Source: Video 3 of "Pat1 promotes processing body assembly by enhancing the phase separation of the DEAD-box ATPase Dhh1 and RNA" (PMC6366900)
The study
The authors work with budding yeast (S. cerevisiae, W303 background) and purified proteins to ask how the assembly of processing bodies (PBs), cytoplasmic RNA-protein granules, is regulated. They focus on the DEAD-box ATPase Dhh1 and its binding partner Pat1.

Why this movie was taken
It is the wild-type Dhh1 reference for a set of movies of Dhh1 mutants and a deletion strain. Living cells in glucose medium were treated with 10 µM hippuristanol, a drug that inhibits eIF4A and so blocks translation initiation, without starving the cells. Cells express Dhh1-GFP and Dcp2-mCherry, both PB components. Three panels show the same field: two greyscale single channels and a green/red merge. The panels are unlabelled; left is probably Dhh1-GFP and middle Dcp2-mCherry. Widefield fluorescence, single plane, 5 min intervals over 3 h; the file repeats frames. No clock or scale bar is visible in the frames supplied.

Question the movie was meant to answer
Does the distribution of Dhh1 and Dcp2 within cells change during hippuristanol treatment, and if so when, where, and do the two proteins behave alike?

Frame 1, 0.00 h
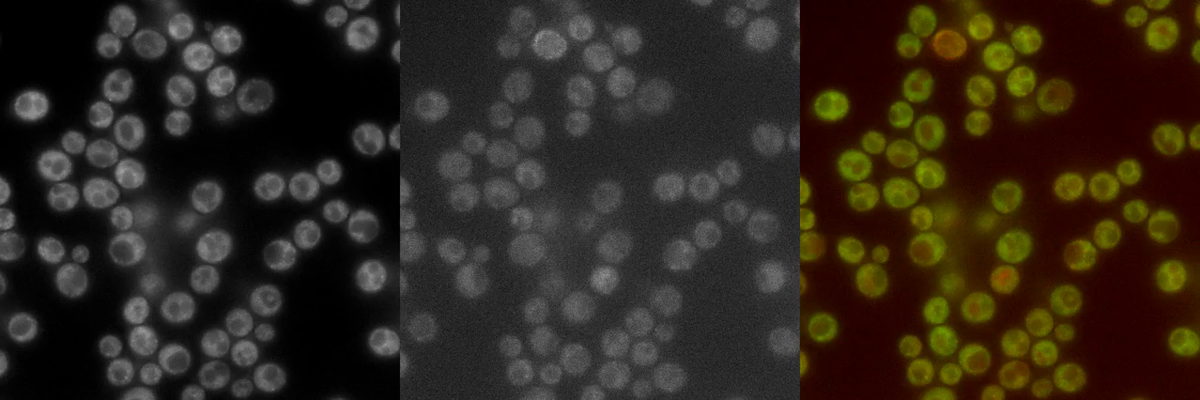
These budding yeast hold Dhh1 and Dcp2 dispersed in the cytosol, the state expected of well-fed cells whose mRNAs are mostly engaged in translation. Dhh1 is an abundant DEAD-box ATPase that binds RNA when loaded with ATP; Dcp2 is the catalytic subunit of the decapping enzyme. Other work shows that Pat1 helps Dhh1 and RNA condense into processing bodies, whereas Not1 stimulates Dhh1's ATPase and favours release and disassembly. Glucose normally restrains assembly, partly through PKA phosphorylation of Pat1.

Hippuristanol separates two signals that starvation delivers together. Blocking eIF4A should let ribosomes run off and free mRNA for Dhh1 while glucose remains present, so the movie asks whether that RNA supply is enough to drive assembly.

At this first time point, Dhh1 (probably the left panel) fills the cytoplasm and is excluded from large round compartments, mostly vacuoles. Almost no cell has a distinct focus; one minute spot at a cell edge may be a small granule. Dcp2 is faint and diffuse, so weak foci could be missed against autofluorescence. A few cells are unusually strong in the Dcp2 channel relative to Dhh1, possibly because they are unhealthy and autofluorescent.

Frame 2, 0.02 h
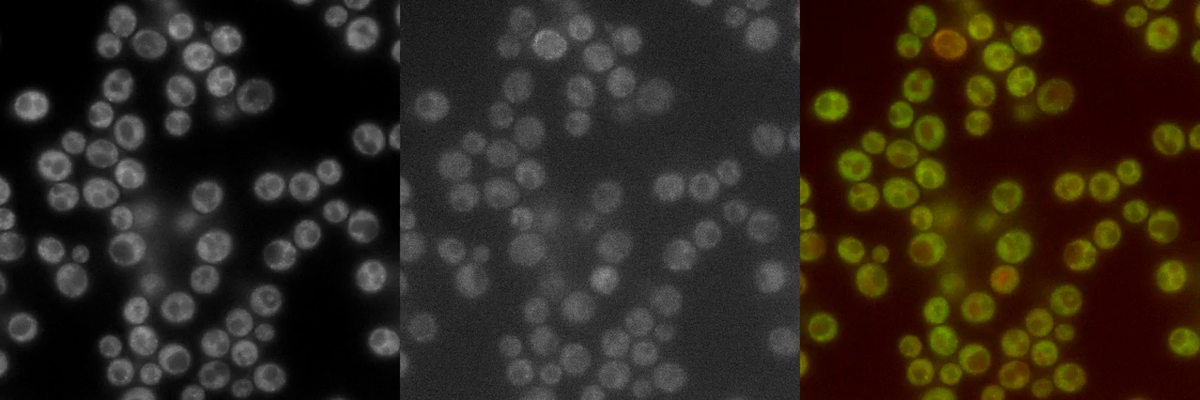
Dhh1 and Dcp2 remain dispersed in the cytosol, and no cell gains or loses a focus. Every cell keeps the same vacuole outline and the same fine cytoplasmic texture. In living yeast, vacuoles and diffusing protein would normally shift at least slightly, so this is almost certainly the same exposure repeated in the file (images were taken every 5 min) rather than a new time point.

The match therefore says nothing about how quickly hippuristanol acts or whether Dhh1 resists condensing. In yeast generally, ribosomes finish and leave most mRNAs within minutes once initiation stops, so the next genuine exposure is the first that could show Dhh1 responding to newly freed mRNA. The small Dhh1 spots at a few cell edges are also unchanged, but a repeated image cannot show whether they are lasting granules.

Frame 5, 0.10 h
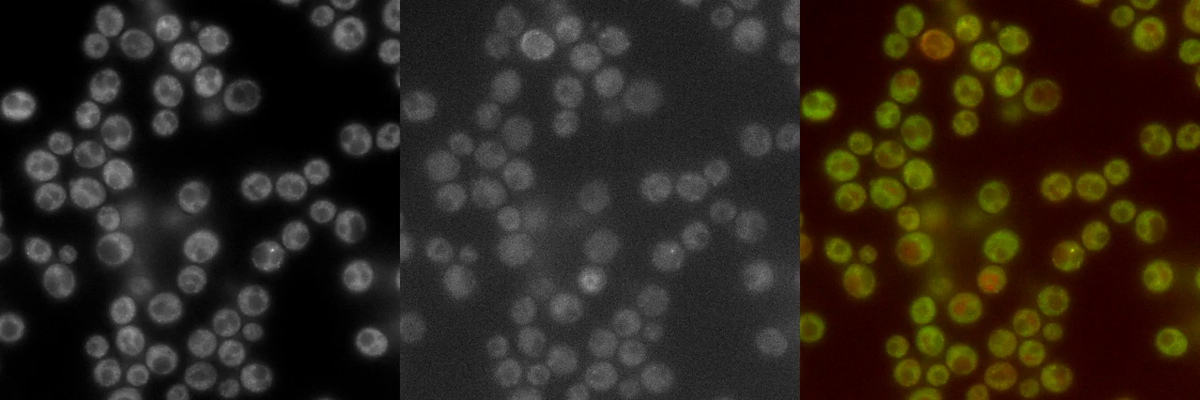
The first processing bodies are probably forming, but only in a small minority of cells. This is a new exposure, about one 5 min step on, because the vacuoles have rearranged and the field has shifted. One cell in the chain right of centre, previously diffuse, now has a compact Dhh1 focus, with a Dcp2 focus at the same place. Because both proteins concentrate there, a shared RNA-protein granule is more likely than a clump of one tagged protein. One or two other cells show fainter Dhh1 specks, too weak in Dcp2 to classify.

Nearly every other cell keeps Dhh1 spread through the cytosol, so most of the pool has not condensed. Either too little mRNA has yet left ribosomes, or glucose signalling through Pat1 still holds assembly back; this frame cannot separate them. A granule drifting into the single focal plane could also look new, so whether foci multiply across cells is the real test.

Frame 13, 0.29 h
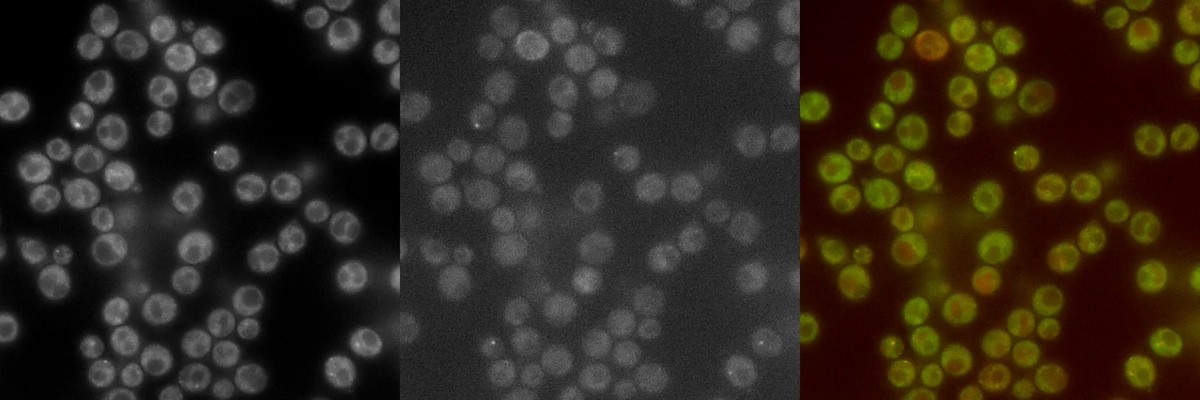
Dhh1 and Dcp2 are now gathering into shared granules in several more cells, but assembly is sparse and most of the Dhh1 pool remains dispersed. In the chain cell noted earlier, the focus first brightened in both proteins and appeared at the opposite side of the cell, as expected if a mobile granule was growing or moving into focus. It is now absent. It may have dissolved, but leaving the single focal plane is at least as likely, since a nearby cell has also blurred out of view.

Meanwhile, foci have appeared in a few previously diffuse cells, including one in the left cluster, small cells near the bottom left and a recently arrived cell above the chain. Several have matching Dcp2 spots, supporting processing bodies over Dhh1-only clumps. Hippuristanol has probably begun freeing mRNA, yet glucose signalling may still limit condensation. Changing focal sampling means this modest spread is not firm evidence of a population-wide response.

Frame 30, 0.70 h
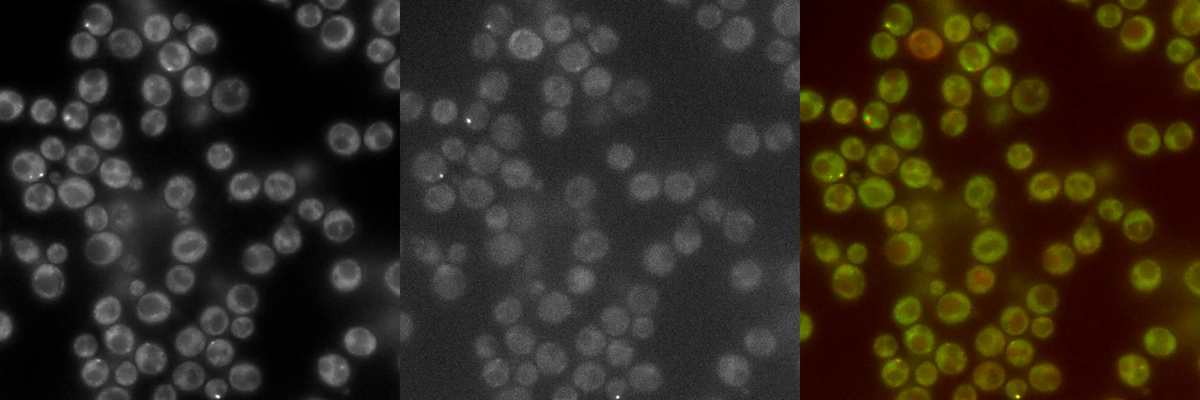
Dhh1 and Dcp2 are now building larger, brighter shared granules in a wider set of cells, so assembly has probably strengthened since the first faint specks. The foci are not simply accumulating, though. One upper-left cell went from diffuse to several foci, blurred, showed two again and now shows none; the cell above the chain lost, regained and again lost its focus. Recurrence in the same cells suggests mobile granules crossing the single focal plane better than repeated dissolution and assembly, although turnover remains possible. A single exposure therefore undercounts cells with granules.

The cells have not stopped growing either. Several mothers are still enlarging small buds, including one beside the left cluster and one just above the large central cell, so existing growth capacity persists and the block to translation may be incomplete.

Dcp2 accompanies Dhh1 in the clearest granules, including those in the left cluster. In one small cell the two signals are slightly offset, perhaps because the granule moved between channel exposures.

Most Dhh1 still fills the cytosol. Freed mRNA is probably promoting condensation, but the response is uneven, consistent with glucose-dependent restraint or with variable drug action.

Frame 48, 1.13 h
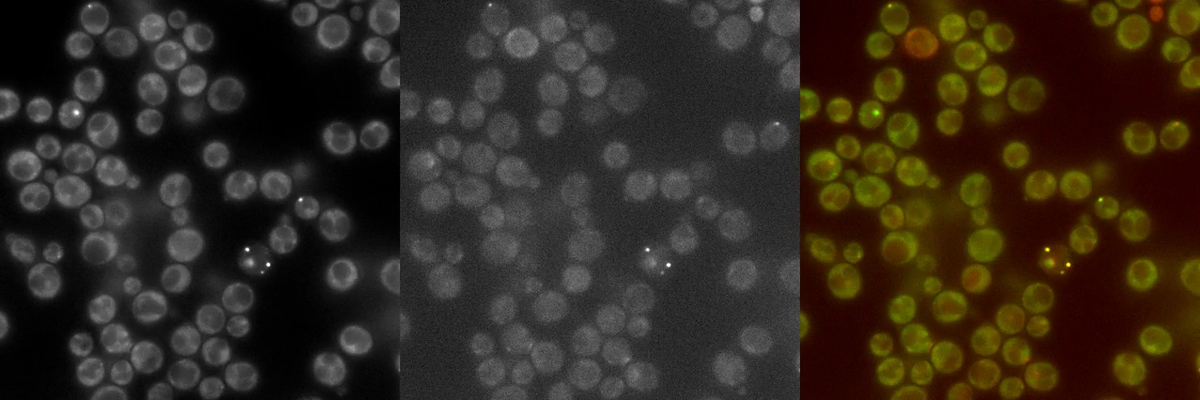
Processing body assembly becomes very uneven between cells. The cell at the lower end of the right-hand chain, where the first clear granule formed, looked diffuse one exposure ago. It now has about four bright Dhh1 and Dcp2 granules, and its cytosolic Dhh1 has dimmed by roughly 30% while the cell keeps its size. The extra Dhh1 signal in the granules equals about two thirds of what the cytosol lost, so within one exposure, 5–6 min, granules may have drawn heavily on that cell's soluble pool. A single plane cannot prove this, and a change in focus or failing cell health could contribute to the dimming.

Elsewhere, bright foci spread to more cells midway through the interval, about a dozen in Dhh1, then mostly faded or left view by now. The left-cluster cell and a large central cell both lost very bright granules between consecutive exposures. Movement out of the focal plane probably explains part of this, so the lower current count does not establish disassembly.

Most granules contained both proteins, but one upper-left Dhh1 focus lacks an obvious Dcp2 partner; motion between exposures or differing composition could explain it. Most cells still keep Dhh1 largely dispersed.

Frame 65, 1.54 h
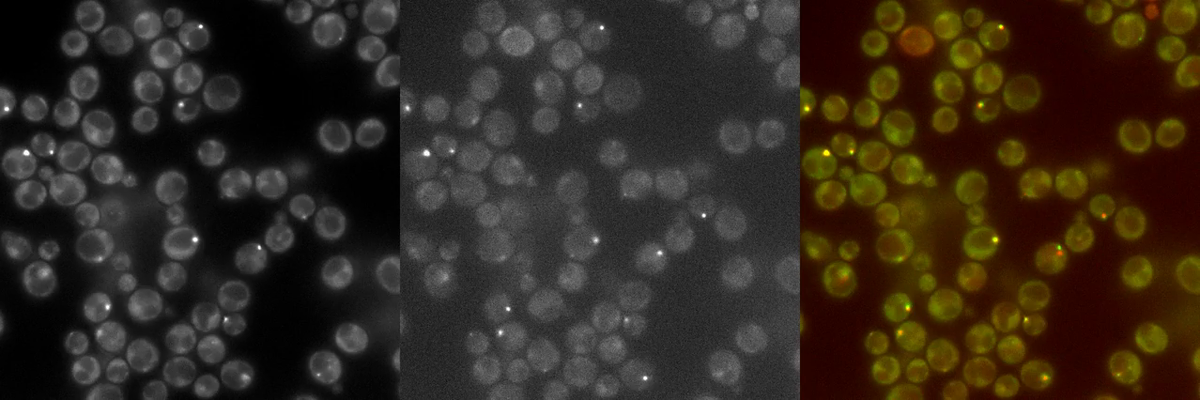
Dhh1 and Dcp2 are again condensed together in many cells, with about a dozen showing clear shared granules against a handful at the last note. This supports processing body assembly continuing in glucose as hippuristanol presumably frees mRNA, although focal sampling still makes the count fluctuate.

The large central cell displays a focus at three different places in successive exposures, brightest now, as expected of a mobile granule that persists and perhaps grows. The left-cluster cell had a bright focus, lost it for two exposures and now has one again, which fits movement through the focal plane better than repeated disassembly.

The cell with four granules regained near-normal cytosolic Dhh1 by the next new exposure, when most of its granule signal was gone. New synthesis could hardly refill the pool with initiation blocked, so its granules may have released Dhh1, a sign that condensation is reversible; alternatively the earlier dimming came from the focal plane. It then showed two bright granules, none, and now one, with Dhh1 and Dcp2 slightly offset, probably by motion between channels. Most cells still keep Dhh1 largely soluble.

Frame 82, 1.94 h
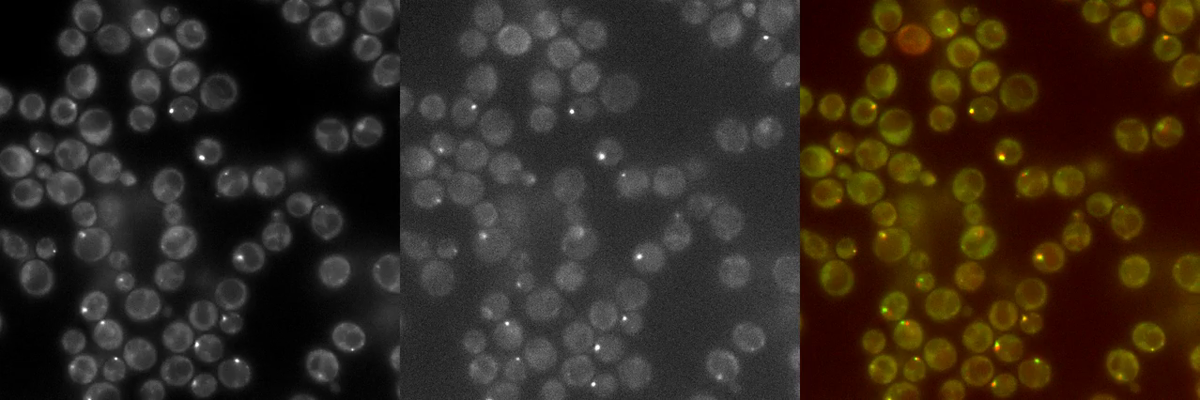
Granule-bearing cells hold roughly level for most of this interval and then rise: clear shared Dhh1 and Dcp2 foci appear in about a dozen cells in the first three new exposures and close to twenty in the latest. One count could reflect a favourable focal plane, but the general direction since the first specks is upward. Freed mRNA is probably still feeding processing bodies, while most Dhh1 stays cytosolic, consistent with continuing glucose restraint.

Individual granules appear long-lived and mobile. The left-cluster cell kept one bright focus through four successive new exposures, about 15 min, as it shifted around the cell, then lost it in the latest. A cell below that cluster went from a blurred Dhh1 glow to a sharp shared focus one exposure later, then to none, as expected of a body crossing the focal plane. The large central cell lost, regained and again lost its focus.

The small cell above the right-hand chain, diffuse for several exposures, again holds a focus bright in both proteins. It has shown foci before, so this is more likely a returning granule than first assembly. The bud beside the left cluster also held a shared focus in one exposure. Small Dhh1–Dcp2 offsets persist, probably from motion between channels.

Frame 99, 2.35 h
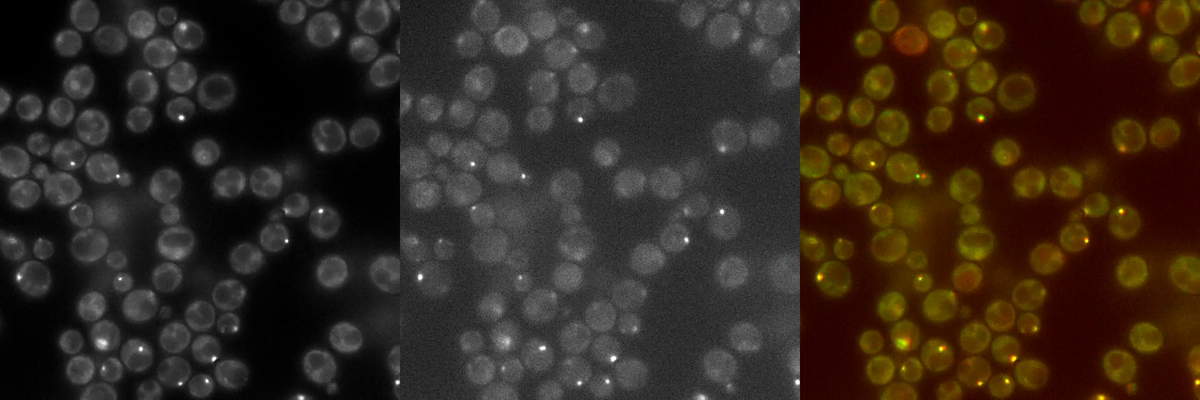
Dhh1 and Dcp2 hold the higher level just reached: roughly twenty cells show shared granules in each new exposure, and rather more show Dcp2 foci, but which cells show them keeps changing. In one upper cell, a bright focus disappeared for two new exposures, returned at the opposite side and is now at the bottom. The large central cell's granule appeared at its top, then its bottom, and is missing now. This fits mobile granules crossing the focal plane, though exchange or re-formation cannot be excluded, so more cells probably contain processing bodies than any image shows.

A budded cell next to the left cluster briefly had foci in both mother and bud, and now has one near their junction. Whether it is entering or leaving the bud is unclear. The Dhh1 and Dcp2 spots there are offset, probably by motion. The bud, which grew during the first hour, has not visibly enlarged since, as expected if hippuristanol is now blocking translation. Cytosolic Dhh1 remains abundant, so condensation is still partial.

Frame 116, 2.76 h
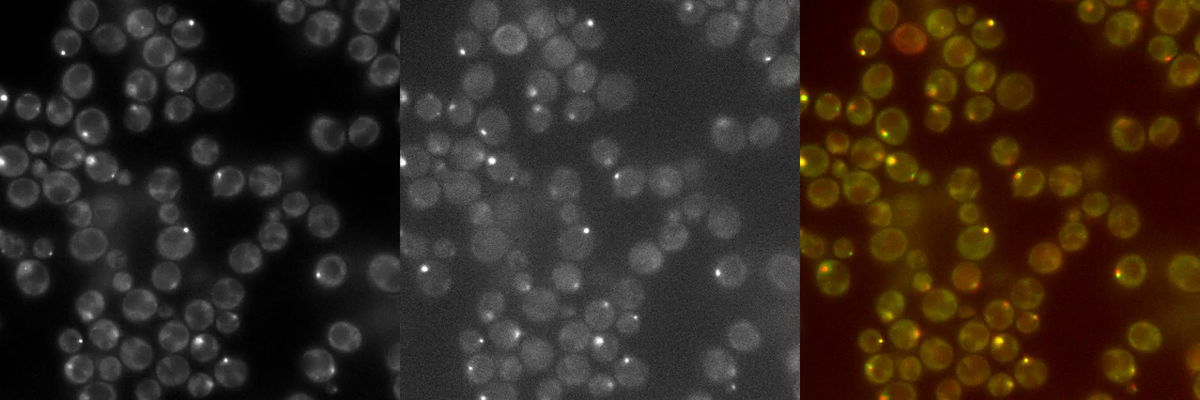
Dhh1 and Dcp2 share granules in a growing number of cells: clear Dhh1 foci climb from under twenty cells to about two dozen or more in two successive exposures, then slip back a little, and Dcp2 foci follow. Assembly is therefore probably still advancing rather than holding steady.

The best evidence for lasting granules comes from the large cell below the left cluster: it shows a focus in every new exposure, bright until the latest, when its Dhh1 part blurs, and the focus moves around the vacuole-filled interior. Once, its Dhh1 and Dcp2 spots sat clearly apart, then overlapped again in the next exposure, supporting motion between channel exposures rather than separate bodies. The large central cell regained a focus that stayed at one side for three exposures, sharpening from a blur as it presumably came into focus.

In the budded cell, a bright granule sat at the neck, then inside the bud in both proteins, then at the neck again. Now the mother holds a bright focus plus a small one near the neck, and the bud shows none. Stable one-way transfer is therefore not seen; the granule may have returned, or separate granules may be involved. Other work describes one-way, myosin-dependent P-body transport from mother to bud [PMC4053424]. Cytosolic Dhh1 remains plentiful, fitting RNA-driven but still restrained condensation.

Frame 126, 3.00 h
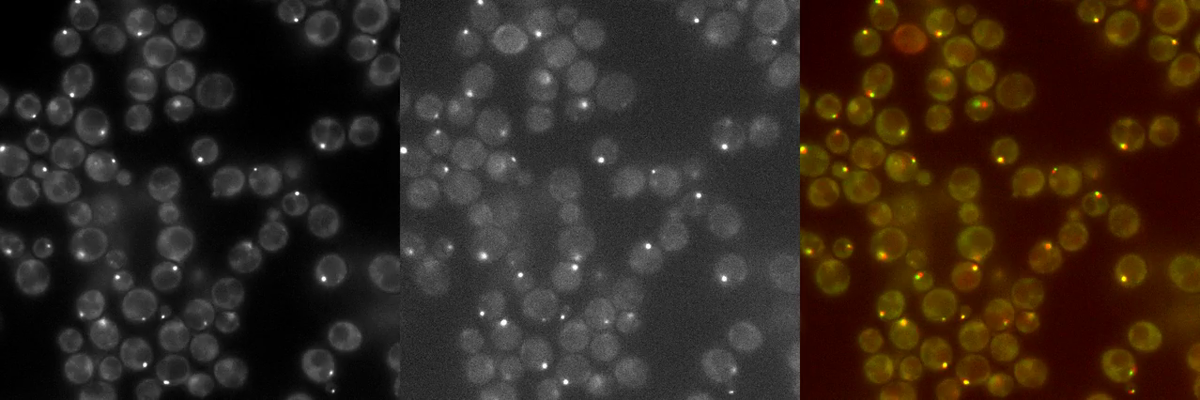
Processing bodies end the treatment widespread: roughly two dozen or more cells now hold compact granules, most containing both Dhh1 and Dcp2. That is about as many as in the best exposures of the previous interval, after a dip in the exposure just before, so it continues a gradual climb over the movie rather than a sudden late jump. Focal plane still shifts any single count.

Several cells support that caution. The cell just below the large central one had a blurred Dcp2-rich glow, which gives way to a sharp shared focus at its opposite edge. The central cell lost its bright focus and now shows a hazy one at its base. The budded cell's mother lost both foci and then showed one again, with none in the bud.

Dhh1 and Dcp2 thus largely condense together while glucose remains, probably because blocked initiation frees mRNA. Cytosolic Dhh1 is still plentiful, though its fluorescence is about 30% below the start. The visible granules hold only a few percent of the in-plane signal, so they cannot account for that fall; photobleaching or loss of Dhh1 is more likely. Without an untreated control, this movie cannot assign the response to the drug alone, nor test how Dhh1's ATPase or Pat1 contributes.

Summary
Dhh1 is an RNA-binding DEAD-box ATPase that, in other work, condenses with RNA into droplets resembling processing bodies, while Not1-stimulated ATP hydrolysis favours release [PMC5096884]. Hippuristanol should raise the supply of ribosome-free mRNA while glucose signalling, which restrains Pat1, stays on.

At 0 h, Dhh1 and Dcp2 were dispersed in the cytosol of almost every cell. At about 0.1 h, one cell showed a clear shared focus, and by 0.29 h a handful did. At 1.13 h one cell held about four bright granules while few neighbours had bright ones. Clear shared granules appeared in about a dozen cells at 1.54 h, close to twenty at 1.94–2.35 h, and roughly two dozen or more in the best exposures from about 2.6 h to the end, so the response is a slow, fluctuating rise. Granules often vanished and reappeared elsewhere in the same cell, probably as mobile bodies crossing the focal plane. Several cells budded and grew buds in the first hour; the best-followed bud then stopped enlarging. Most Dhh1 stayed soluble. The file holds 30 distinct exposures, so these times imply about 6 min spacing; at the stated 5 min it would span about 2.4 h.

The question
Yes, the distribution changes. Both proteins go from dispersed (0 h) to compact cytoplasmic foci, sparse at 0.29 h and widespread by about 2 h. Foci typically number one or two per cell, in the cytoplasm around the vacuole, and most contain both proteins, so Dhh1 and Dcp2 behave largely alike.

The movie answers clearly that foci appear and are shared, but only partly when each cell responds. A single plane misses granules, focus varies, and weak early Dcp2 signal could hide small foci. In the study's companion movies of Dhh1 mutants (S292D/N294D and R295D) under the same drug and interval, Dhh1 foci stay almost absent, so imaging and drug exposure do not by themselves cluster Dhh1-GFP. No untreated wild-type movie is available, so the change still cannot be assigned to hippuristanol alone.

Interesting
1. Granules become widespread over hours, although ribosome run-off normally takes minutes; the companion wild-type PAT1 movie rises slowly too. Free mRNA may not be the only limit: glucose restraint, partial drug action (buds still grew early) or slow growth from undetectable clusters could each delay assembly. The delay is fairly secure; its cause is not. Polysome profiles alongside z-stack imaging, with and without phosphosite-mutant Pat1, would test this.

2. Dcp2 foci stand out from a faint background, whereas Dhh1 foci hold only about 3% of the in-plane Dhh1 signal. Cell Dhh1 fluorescence fell about 30%, but it fell similarly in the R295D mutant without Dhh1 granules, so bleaching or protein loss is likelier than depletion into granules. Some Dcp2 foci also form late in both Dhh1 mutants, with little Dhh1, so Dcp2 may partition independently to a degree. Calibrated intensities and FRAP would measure partitioning and exchange.

3. One cell went from diffuse to four granules and back to near-normal cytosol within two exposures, with total Dhh1 signal roughly conserved (within about 25%), and a bright granule visited a bud and was next seen at its neck. Either could reflect reversible condensation and movement, or a single plane sampling different granules. This is speculative. Fast 3D imaging with a vacuole marker would tell them apart.

